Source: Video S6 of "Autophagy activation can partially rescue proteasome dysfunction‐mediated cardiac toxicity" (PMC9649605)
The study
The authors use adult Drosophila to study how reduced proteasome function affects the heart, by gene knockdown in the heart or by feeding proteasome inhibitor drugs, and test diets, genes and drugs meant to activate autophagy.

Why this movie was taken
It is one of the recordings of heart activity in drug-fed flies. This fly received bortezomib (BTZ, a proteasome inhibitor, 1 µM) together with metformin (MET, an anti-glycemic drug also considered an autophagy activator, 1 mM) in the food; the related figure gives 14 days of treatment. The companion movie, Video S5, shows BTZ alone. A young adult fly was dissected to expose the beating heart, in oxygenated artificial hemolymph at room temperature, and filmed with a digital camera on a microscope. Single view, no fluorescent marker described; colours are not a reporter. No labels, clock or scale bar; frame interval not stated. In the paper, beats were counted and normalized to a 30 s period.

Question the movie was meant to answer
How often and how regularly does the heart beat in a fly given both drugs?

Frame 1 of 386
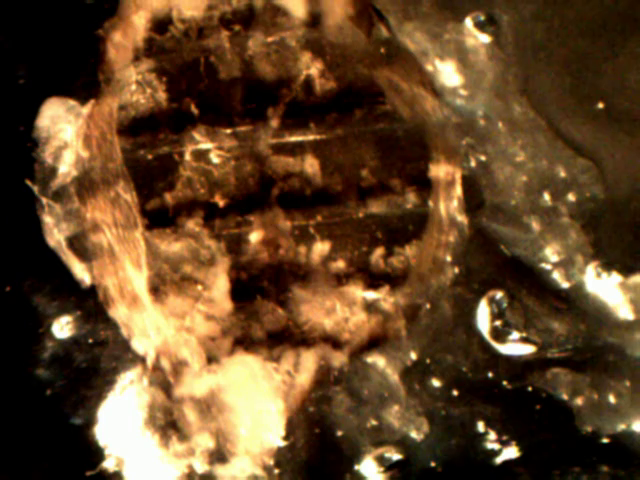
The fly's heart is a thin muscular tube on the inner dorsal wall of the abdomen, one layer of cardiomyocytes thick, and it pumps hemolymph mainly toward the head. Paired ostia admit hemolymph, and alary muscles and fat body flank the tube. The beat is myogenic: pacemaker activity spreads as calcium-driven contraction, so rhythm persists in oxygenated hemolymph after the abdomen is opened, even if central nerve input is lost.

Constantly working muscle depends on clearing damaged proteins. Bortezomib blocks the proteasome's chymotrypsin-like site. Metformin may relieve the load by raising autophagy, probably partly through AMPK, though it also alters mitochondrial metabolism. Beat frequency and regularity test whether cardiac function holds up under both drugs.

Here the abdomen lies open, its successive dark tergites seen from inside between the fibrous flanks of the body wall. Branching, shiny tracheae, which deliver air directly to tissues, and pale clumps, probably fat body, remain attached. The heart should cross the tergites along the midline, probably beneath the irregular central strip of tissue, but its walls are not distinct. One still cannot show whether the heart is contracted or relaxed, or beating at all; tugging of attached tissue in later frames should reveal that.

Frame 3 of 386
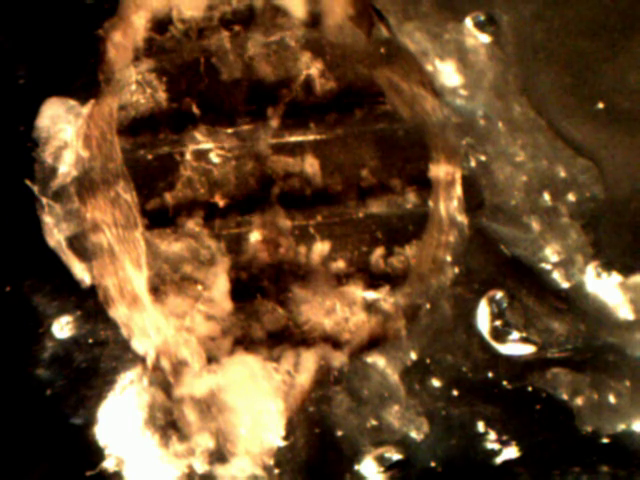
The heart contracts: between frames 2 and 3 the cardiomyocytes shorten together and the tube pulls its surroundings in. Over the dark cuticle between two tergites, a faint lengthwise line, probably one heart wall, moves inward by about 2% of the width of the opened abdomen. A short tracheal branch on that side follows it toward the midline, and pale midline tissue in the neighbouring segments moves in the same step. The body-wall muscle along both flanks stays still, so this is not an abdominal twitch.

The contraction is nearly complete within one frame step, and the segments move in the same step. That fits excitation passing quickly from cell to cell, with calcium release switching on the whole visible length of tube, but it is too fast here to show which end fired first. The movement is small because most of the tube lies under tissue that damps it. One beat shows that the heart still contracts under bortezomib plus metformin, but gives neither rate nor regularity.

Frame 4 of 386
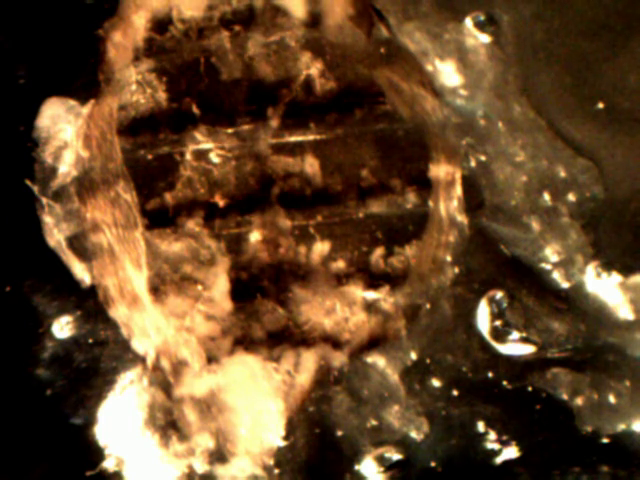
The heart holds its contraction across this one-frame step. The faint wall line, the tracheal branch beside it and the midline tissue stay in the inward position they took at frame 3, and the pull is marginally stronger. The fibrous body wall on both flanks is still.

The cardiomyocytes are therefore at or near peak systole, with calcium presumably still high around the myofilaments. The lack of further movement here is a held contraction, not rest. In other semi-intact fly hearts a contraction lasts about 0.2 to 0.28 s (PMC5459509), so a systole spanning more than one frame is plausible at an ordinary video rate. The frame interval is unknown, so I cannot say whether this one is prolonged.

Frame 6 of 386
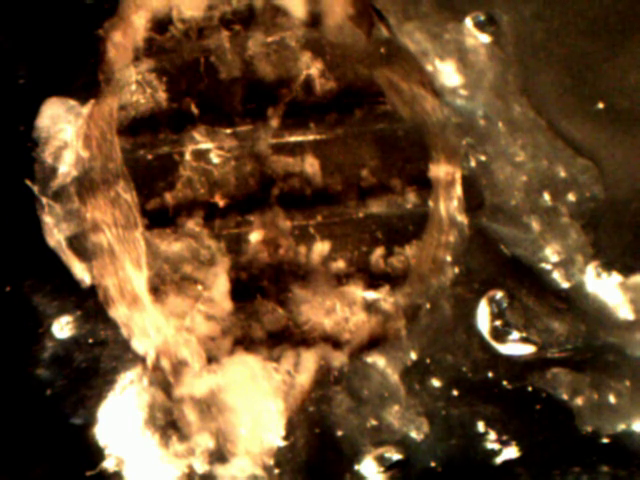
The heart relaxes. By frame 5 the midline tissue has come a little over halfway back, and by frame 6 the faint wall line and the tracheal branch are again where they lay before the beat. The cardiomyocytes have presumably returned calcium to the sarcoplasmic reticulum, and the alary muscles and elastic matrix can reopen the tube so that hemolymph enters through the ostia. No flow is visible.

The first beat is now complete: shortening within about one frame, then return over about two. The tissue comes back without leftover inward pull, so this relaxation looks full as far as the attachments report it. Lumen width itself is hidden, and one cycle cannot show whether rhythm is preserved under bortezomib plus metformin.

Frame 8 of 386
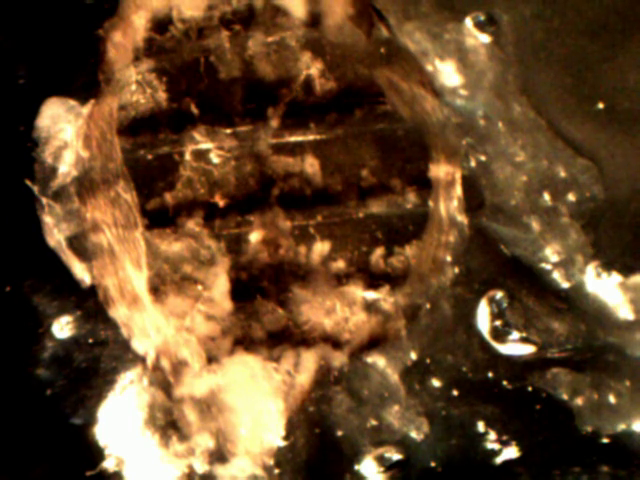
The heart is at rest through frame 8. The midline tissue, its tracheae and the faint wall line stay where the relaxation left them, and the flank muscle does not move either.

This is diastole: the cardiomyocytes are relaxed and the tube can refill while pacemaker cells approach their next discharge. The rest has lasted about three frames so far, about as long as the heart spent contracted. In other semi-intact hearts the relaxed phase is longer and more variable than the contraction (PMC5459509), so the length of this phase is likely to set both rate and regularity under bortezomib plus metformin. The next beat is needed to measure it.

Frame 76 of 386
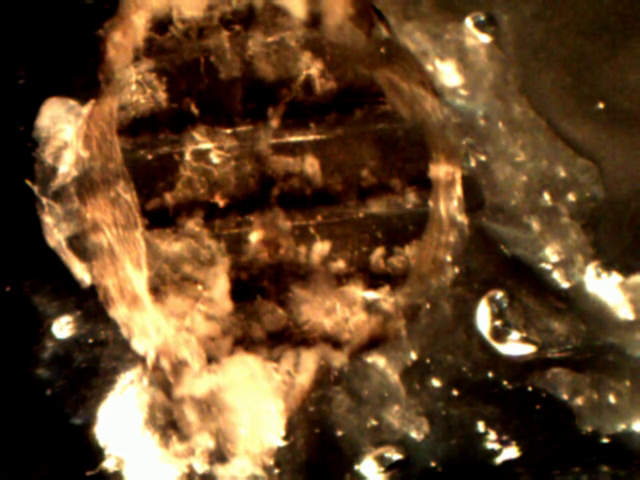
The heart beats steadily through this stretch: ten contractions occur between frame 8 and frame 76, about one every seven frames. Each time the midline tissue in several segments moves together and falls back, while the flank muscle stays still. In the last frames the tube contracts at frames 71 to 72 and is relaxed again by frame 73, so frame 76 shows diastole.

The rhythm is fairly regular but not perfect. Most beats follow after six to eight frames, but one comes only four frames after its predecessor, around frames 17 to 21. This could be an early discharge from a second pacemaker site, or ordinary jitter of a single pacemaker; beat timing alone cannot separate them.

The beats keep a similar size and return to rest, with no lasting contracture. The cardiomyocytes therefore go on releasing and clearing calcium beat after beat under bortezomib plus metformin, though nothing here says which drug shapes the rhythm.

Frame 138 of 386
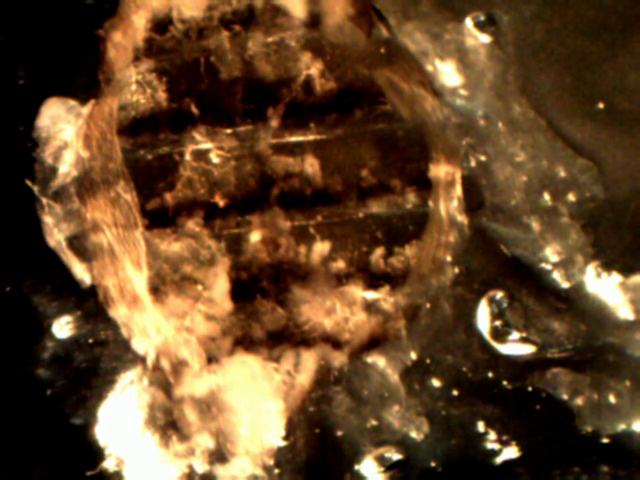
The heart keeps its rate, with ten more contractions between frames 76 and 138, the last at frames 136 to 137, so the tube is just relaxing at frame 138. Two beats come early, about four frames after the one before, around frames 78 to 82 and 96 to 100. In the first of these the heart contracts again before it has fully relaxed. Such closely paired beats are the main irregularity, and the heart resumes its usual spacing after each without a long pause.

A slower change is also present. From about frames 84 to 95 the midline tissue over two neighbouring segments shifts its resting position, by more than a single beat moves it there, and it is still easing back toward its old place at frame 138. Beating continues throughout, the other segments keep their rest position, and the flanks do not move. The cause is not visible; a slow pull by an alary muscle or by attached tissue is one guess.

The drugs acted over days of feeding, so a steady rate within one short recording is expected and does not by itself show that metformin protected the rhythm.

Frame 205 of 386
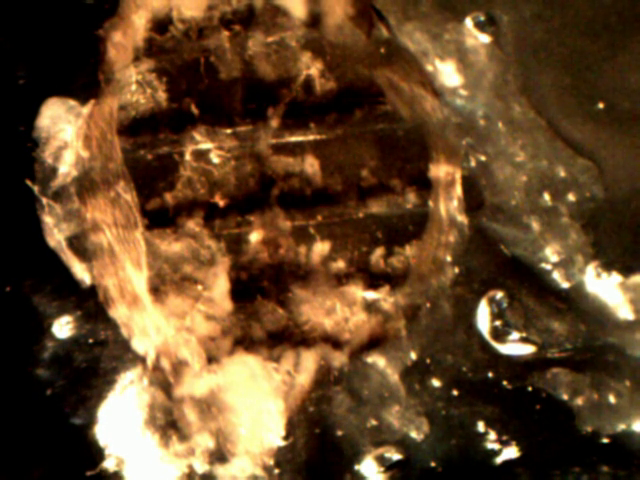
The heart beats on past the middle of the recording, again with ten contractions, from frame 138 to frame 205. The contraction at frame 202 ends this series, and the tube is back at rest by frame 205. Beat size is unchanged, so nothing suggests that the cardiomyocytes are running down through poor oxygen supply or failing calcium clearance.

The least regular moment so far comes here. A beat at frame 157 follows only three frames after the one at frame 154, and the next arrives nine frames later. An early beat followed by a longer rest is what an extra discharge that resets or blocks the pacemaker would give, although three frames are few for timing this. The other beats mostly return every seven or eight frames.

The midline tissue that had shifted its resting position comes back during this stretch and is in place by about frame 180. That displacement was therefore reversible, and the heart beat through it.

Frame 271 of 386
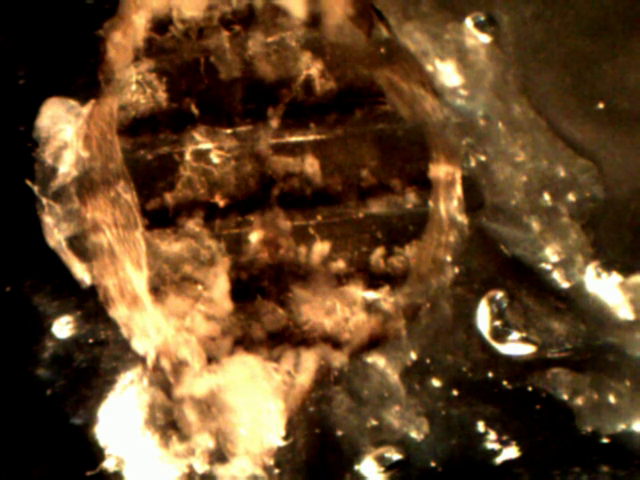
The heart is at its most regular in this stretch. Ten contractions occur between frames 205 and 271, each six to eight frames after the last, with no paired beats and no long rest. The final one, at frames 267 to 269, moves the midline tissue and releases it by frame 270, so frame 271 shows diastole.

The pacemaker is therefore able to fire at an even spacing for at least ten cycles under bortezomib plus metformin. The early beats seen before are intermittent, which argues against a heart that has lost its pacemaker control altogether. About a third of each cycle is spent contracted and two thirds relaxed, leaving time for refilling.

The flank muscle still shows no movement in step with the beats. Rate per second remains unknown because the frame interval is not stated.

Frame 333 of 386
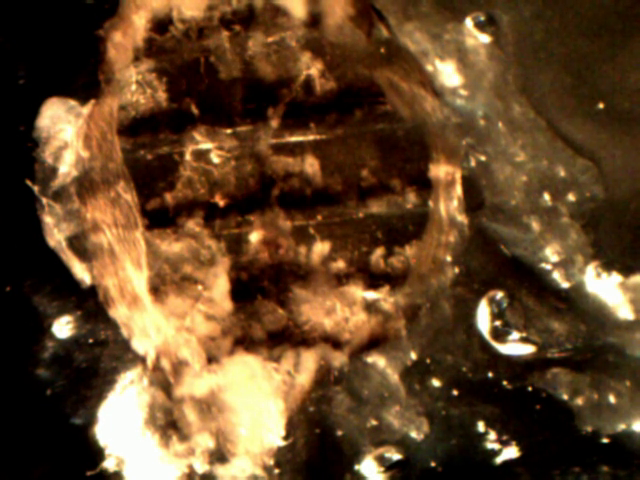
The heart keeps beating, with nine contractions between frames 271 and 333, five to eight frames apart. The last contraction, at frames 328 to 329, is clear: midline tissue in several segments moves in the same step and returns by about frame 331. Frame 333 is a resting frame.

The patch of midline tissue beside the small bright clump takes part in this. It darkens slightly with each contraction and recovers with each relaxation, as expected if the heart wall beneath it moves. The small shade differences between one resting frame and another are slow drift and carry no beat of their own.

Paired early beats are absent here too, so the even rhythm has now lasted for roughly twenty beats. That leaves the pacemaker stable for this part of the recording, without showing why.

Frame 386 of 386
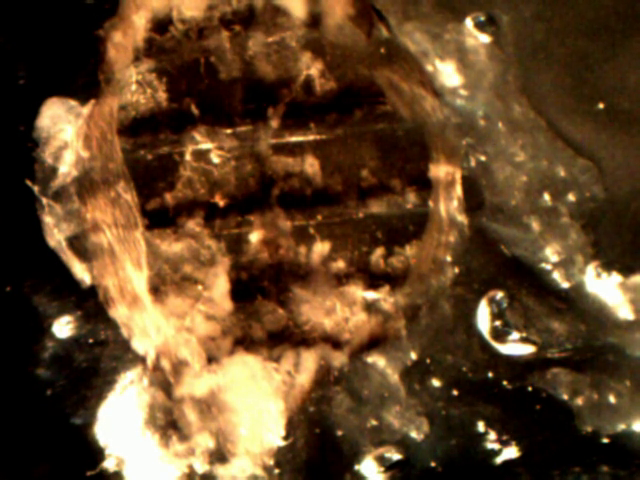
The heart is still beating at the end, with nine contractions between frames 333 and 386. The last occurs at frame 383 and the tube has relaxed again by frame 385, so the recording closes in diastole. The contractions are as large as at the start, and the attachments return to the same place, so neither fatigue nor contracture has appeared.

Early beats return after the even stretch: one around frames 341 to 345 and one around frames 373 to 376, each followed by a near-normal interval of about seven frames. The base rhythm thus persists while single beats are inserted, which looks more like occasional extra discharges than a failing pacemaker. Incomplete sampling of each beat leaves the exact timing uncertain by about a frame.

A beat rhythm can therefore be read under bortezomib plus metformin, in frames though not in seconds. Whether metformin is responsible needs the heart given bortezomib alone, and more than one fly.

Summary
The fly heart is a myogenic tube of cardiomyocytes: pacemaker activity triggers calcium-driven contraction, then calcium is cleared and the tube refills through its ostia. In flies, 14 days of bortezomib lowers beat rate and causes arrhythmia (PMC5736585). In mice given a related inhibitor, metformin preserved heart function along with AMPK activation and autophagy (PMC8537073). No frame here reports protein clearance or autophagy.

The heart beats from the first frames to the last. The wall itself is mostly hidden, but at each beat a faint wall line and the attached trachea move inward, and midline tissue in several segments moves in the same frame step. The contraction develops in about one frame, lasts about two at half height, and relaxes back to the same rest position. Beat size does not decline, and the flank muscle does not move with the beat. From about frame 84 to frame 180 the midline tissue over two segments slowly shifts its resting place and returns while beating continues.

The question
The heart contracts 59 times in 386 frames, on average every 6.6 frames (SD 1.3, coefficient of variation 0.20). Most intervals are five to eight frames. Seven are only three or four, and the longest is nine, so there is no arrest. The rhythm is thus fairly regular, with occasional early beats. With about three frames per contraction and rest, timing is good to about one frame.

The companion heart given bortezomib alone (Video S5) beats 24 times in 373 frames, with intervals from 8 to 34 frames (mean 15.7, coefficient of variation 0.50). In frames, the heart given both drugs beats more than twice as often and more evenly. This fits a protective effect of metformin, but it is one fly of each kind, and equal frame rates are assumed. The frame interval is not stated, so beats per 30 s cannot be given. If the contraction lasts the usual 0.2 to 0.28 s (PMC5459509), the rate would be very roughly one to two per second.

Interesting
1. The contraction itself lasts about as long in both hearts (2.1 frames here, 2.3 to 2.5 with bortezomib alone), while the rest between beats differs greatly. Bortezomib may therefore act mainly on pacemaker firing, and metformin may restore it, with contraction and relaxation less affected. Moderate to low confidence, since frame rates could differ. High-speed imaging with membrane-potential recording in several flies per treatment would test it.

2. Early beats come singly, about four frames after a normal beat, and the heart then resumes near its usual spacing. A second pacemaker site could fire these, since fly hearts can be driven from either end, or one pacemaker could discharge twice. Low confidence. All visible segments move within the same frame, so direction cannot be read here. Calcium imaging along the tube at 100 or more frames per second would show where each early beat starts.

3. The beat moves tissue much farther out on one side of the midline than on the other, while flank muscle stays still. The heart probably pulls through attached tracheae, fat body or alary muscles, left unequal by dissection. Moderate confidence that the movement starts in the heart, low for the link. Cutting single attachments while filming would test it.

